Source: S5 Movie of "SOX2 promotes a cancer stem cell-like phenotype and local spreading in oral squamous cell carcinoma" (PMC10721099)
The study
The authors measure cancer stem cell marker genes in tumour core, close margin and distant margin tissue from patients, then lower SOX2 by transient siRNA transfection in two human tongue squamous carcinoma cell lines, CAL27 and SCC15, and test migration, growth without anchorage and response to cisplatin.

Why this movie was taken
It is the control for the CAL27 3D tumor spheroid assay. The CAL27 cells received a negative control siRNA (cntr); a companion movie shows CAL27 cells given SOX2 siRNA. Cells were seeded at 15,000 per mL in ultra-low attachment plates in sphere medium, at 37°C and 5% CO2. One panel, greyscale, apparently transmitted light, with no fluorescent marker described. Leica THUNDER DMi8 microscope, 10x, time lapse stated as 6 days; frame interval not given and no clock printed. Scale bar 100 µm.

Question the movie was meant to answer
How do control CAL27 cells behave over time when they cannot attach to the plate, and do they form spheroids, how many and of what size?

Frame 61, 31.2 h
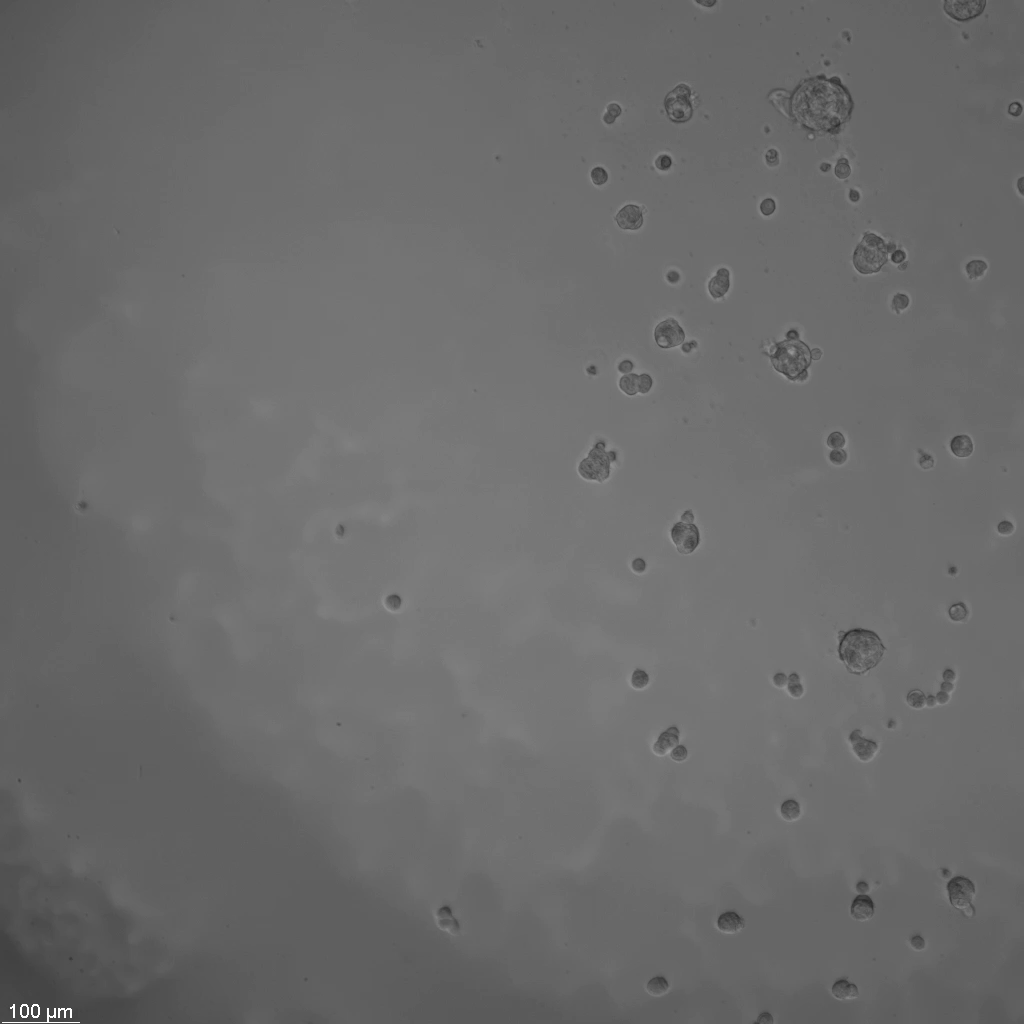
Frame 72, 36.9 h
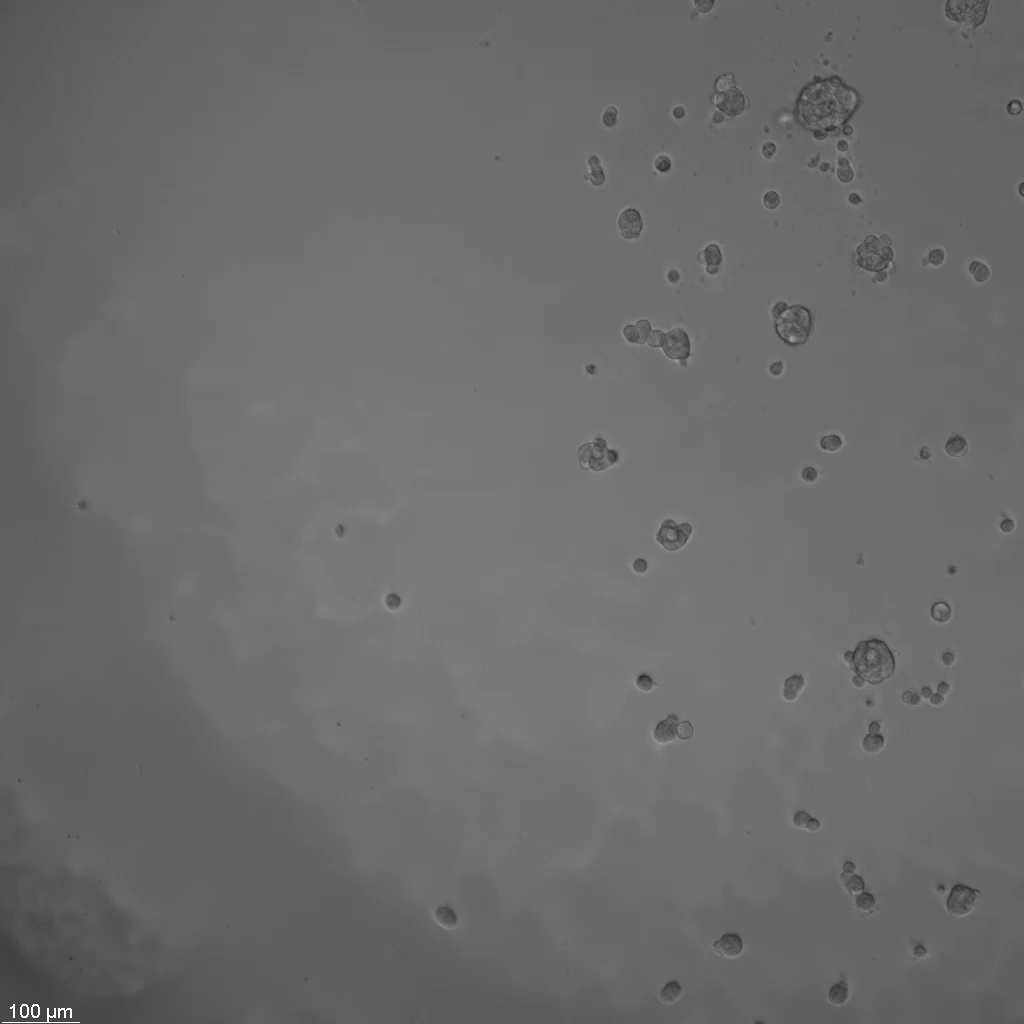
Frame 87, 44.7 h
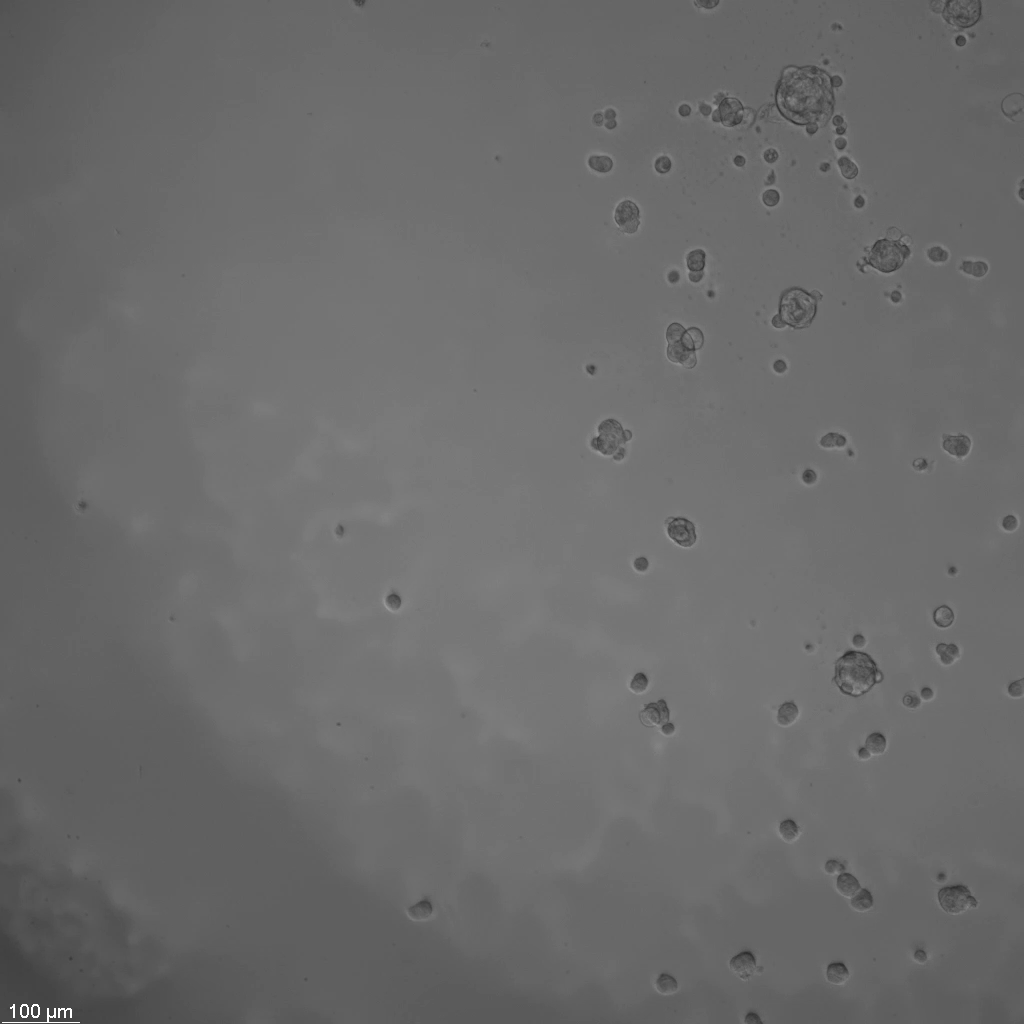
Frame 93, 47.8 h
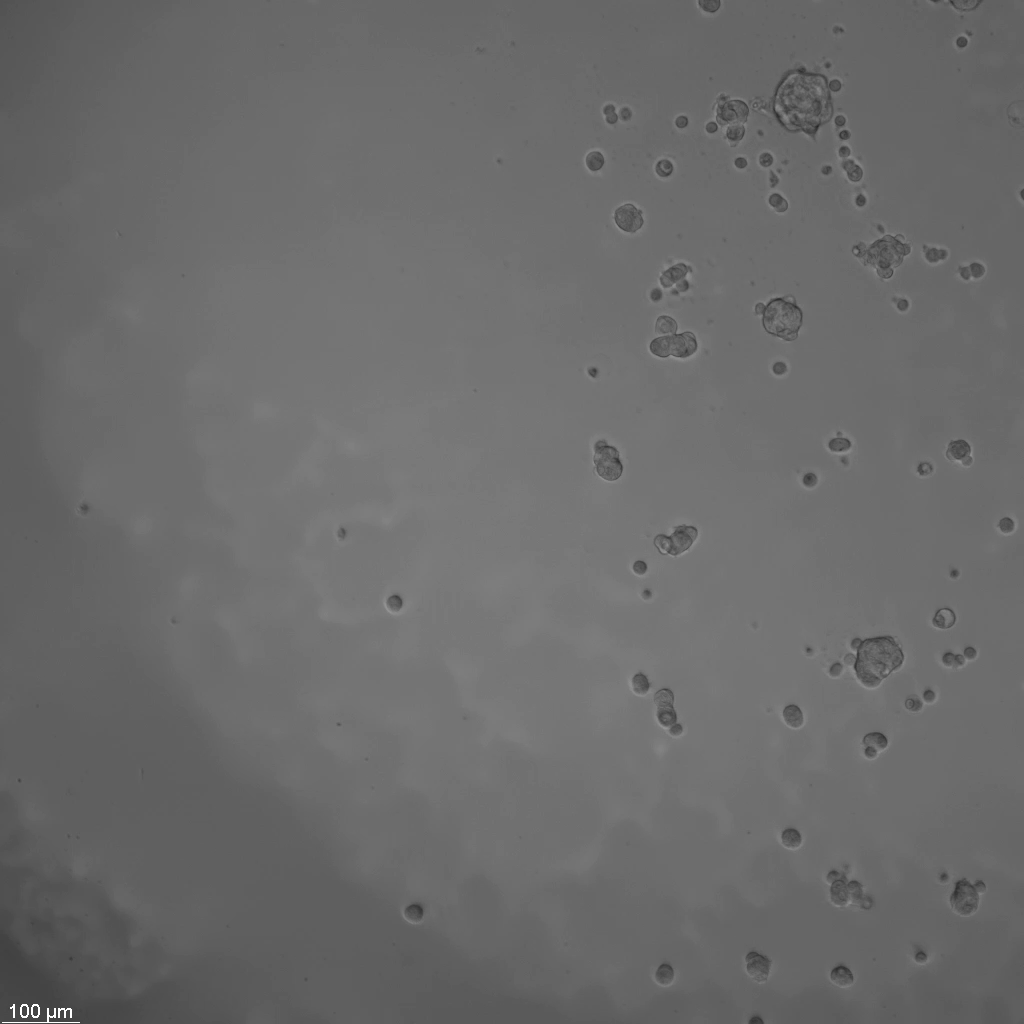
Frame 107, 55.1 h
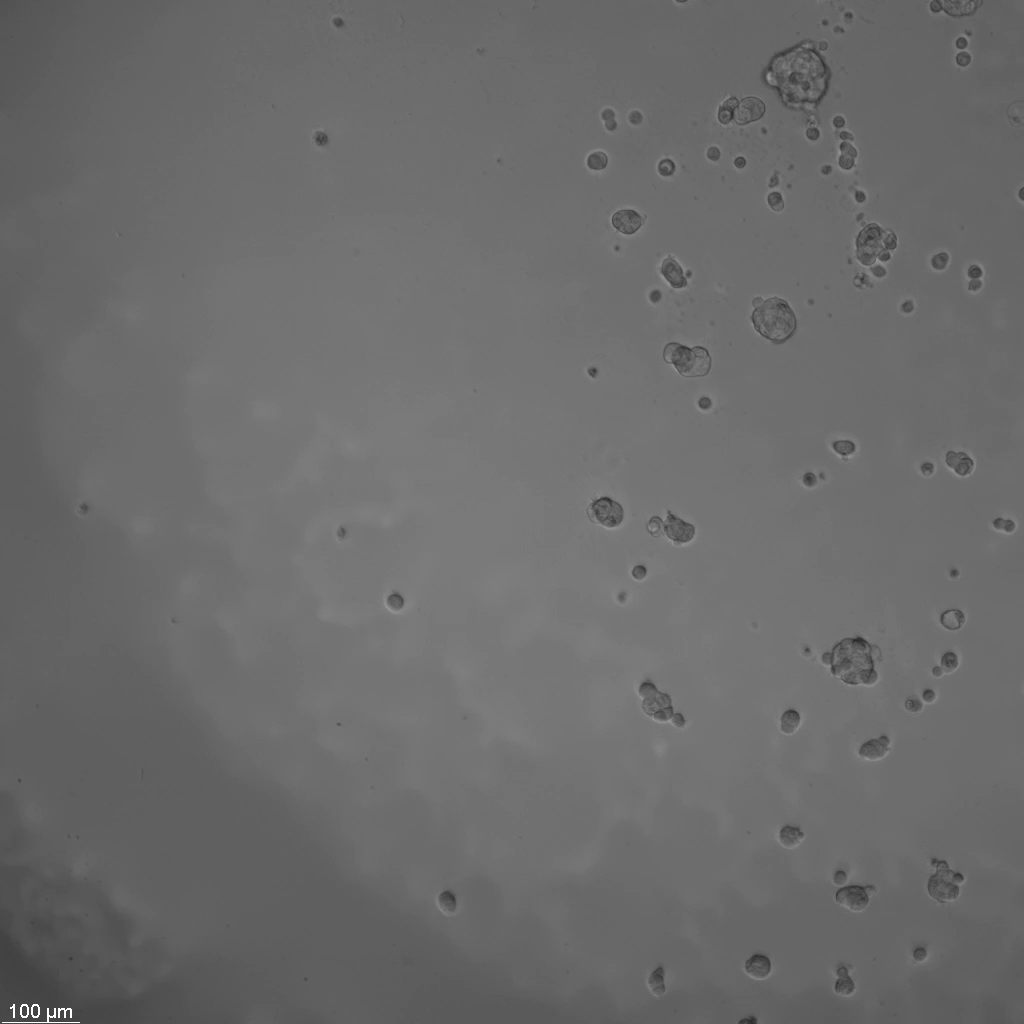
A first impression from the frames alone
Pale, sharply bounded inclusions could be cell-in-cell events (entosis) caused by matrix loss, with later recovery or release. In the frames, an isolated cell holds a large pale compartment with the denser material pushed into a crescent, from about 33 h to 58 h. By about 61-65 h it has ordinary texture again, and it stays intact for at least 20 h more. Several clusters also hold round pale bodies inside. One on the lower spheroid moved to the margin and stood out as a blister (earlier notes). A pale dome on another cluster folded back into a compact outline. In other work, detached carcinoma cells with E-cadherin can invade one another (entosis), and the inner cell may be digested or released. Reading these structures as entosis is inference. Giant macropinosomes, large blebs or reversible swelling would also fit. A vacuolated state lasting a day and then recovering is not what plain lysis predicts, and it would change how death and compaction are scored here.

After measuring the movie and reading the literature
A floating cancer body balloons, collapses, then survives
Among tongue cancer cells kept from attaching, one rounded body slowly filled with a clear space over about 40 hours, lost it within about 7 hours and stayed intact for three more days, which looks more like a known giant fluid vacuole or a small fluid lumen than one cell swallowing another.

First, what is missing: no nuclear, membrane, dextran or viability test can be made on this single transmitted-light channel. Cause and mechanism are therefore untested, and everything rests on two bodies.

Epithelial cancer cells deprived of attachment can aggregate, die, invade one another (entosis) or fill with fluid vacuoles. The first reader saw an isolated pale-centred body in control CAL27 cells and suggested entosis with recovery. The body is real; entosis is not what the pixels favour.

Small pale inclusions are visible at 18-20 h, when the body is 19-20 um wide. The space enlarges as the body swells to 26-28 um by 40-60 h; at its fullest the dense material is a cap on a clear sphere. Between 59 and 61 h the space breaks into strands around a dark clump, and by 66 h the body is 22 um, about half its former volume. It stays intact, textured and changing in outline to 144 h. Dim frames and jitter do not explain this. Identity before frame 61 is inferred across two jumps.

In S6, CAL27 given SOX2 siRNA, a body near single-cell size develops a clear space that grows for tens of hours to 19-20.5 um, then collapses at 133-138 h to a dark 11.5 um object. So filling and collapse occurred in 2 of 2 bodies followed, but visible recovery in 1 of 2; two further S5 pale bodies never cleared. Paleness does not predict fate. One body per condition says nothing about SOX2, and zero detections in SCC15 mean little because the detector missed known cases.

Entosis predicts an inner cell; none was seen entering, inside or leaving. A completed event before the S5 body entered the image is not excluded, nor is an uptake behind the S6 size step at 38-44 h. The nearest paper opened describes giant unilocular vacuoles in detached epithelial cells, without an inner cell and reversible. A squamous line, no actin drug, days of persistence and loss while unattached would be new, if the structure is the same.

Two measurements weaken the single-cell reading of S5. It is several times the median cell volume before swelling, and it ends larger than it began. A compact group around a fluid lumen remains a serious rival; a nearby cluster folds a thin dome.

The source paper's Fig 5 and the spheroid passages give only counts and diameters at six days. Verdict: observation confirmed, entosis not supported, possible new case of a known vacuole.

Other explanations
1. Fluid lumen in a compact group of a few cells, about 25-30% for S5. For: body too large for one typical cell before and after; clusters of 2-4 cells sit at that image edge before frame 36; a nearby cluster forms and folds a thin dome. Against: round outline, single crescent, no cell boundaries seen at 10x; fits S6 poorly, as it was near single-cell size.
2. Entosis with digestion or release, about 10%. For: detachment triggers it and the outer nucleus is crescent-shaped; S5 is large and its history before frame 36 is off the image; the S6 size step at 38-44 h. Against: 0 of 2 bodies show an entering, inner or released cell; the space starts small and grows, whereas one left by a digested cell should start near cell size and shrink (inference; no direct source found). Bull's-eye bodies beside the spheroid are better candidates but unresolved.
3. Osmotic swelling, or death with ballooning and shrinkage, about 10% for S5, more likely for S6. For: the strandy stage at frames 116-124 looks like dying; a ballooned neighbour and a strandy body at frames 192-278 never cleared. Against for S5: regained even texture, changes of outline, intact to 144 h.
4. Focus, compression or lighting artefact, under 2%.

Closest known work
PMC11542918 (opened), eLife 2024, giant unilocular vacuole; the nearest. Same: detached epithelial cells, one clear vacuole filling most of the cell, no inner cell, slow enlargement, later removal with survival. Differs: mainly MCF-10A under actin disruption, within 24 h, occasional without drug; reported as specific to lines from secretory tissues; reversal shown after re-attachment and drug removal. Left as new, if the structure is the same: a tongue squamous line, no actin drug, tens of hours (2 bodies), and loss with persistence while unattached (1 body).
PMC7563411 (opened), entosis review: detachment trigger, crescent outer nucleus, inner cell may die or leave. Differs: needs an inner cell, none seen here.
Not opened, search openings only: PMC5342458 and PMC5028019, vacuolization in death and survival, and spheroids of head and neck cancer lines; PMC4329815 and PMC7851083, macropinocytic vacuoles and methuosis.

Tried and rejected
Automatic centroid tracking locked on background or debris before frame 61 and lost the body from about frame 157; a check gave no output. Hand-seeded circle fits were used instead; in a check fits at frames 69, 74-76, 111, 113 and 156 were off target and excluded. Between frames 157 and 183 identity rests on stepwise views and a few tracked frames. The pale-ring detector found the S5 body at 82, 94, 106 and 112 but missed it at 46, 58 and 70, and missed the S6 body at 202 and 214, so it cannot give rates, prove absence in SCC15 or test SOX2. S6 fits at 63 and 74 lie at the search limit and those from 267 have low scores.

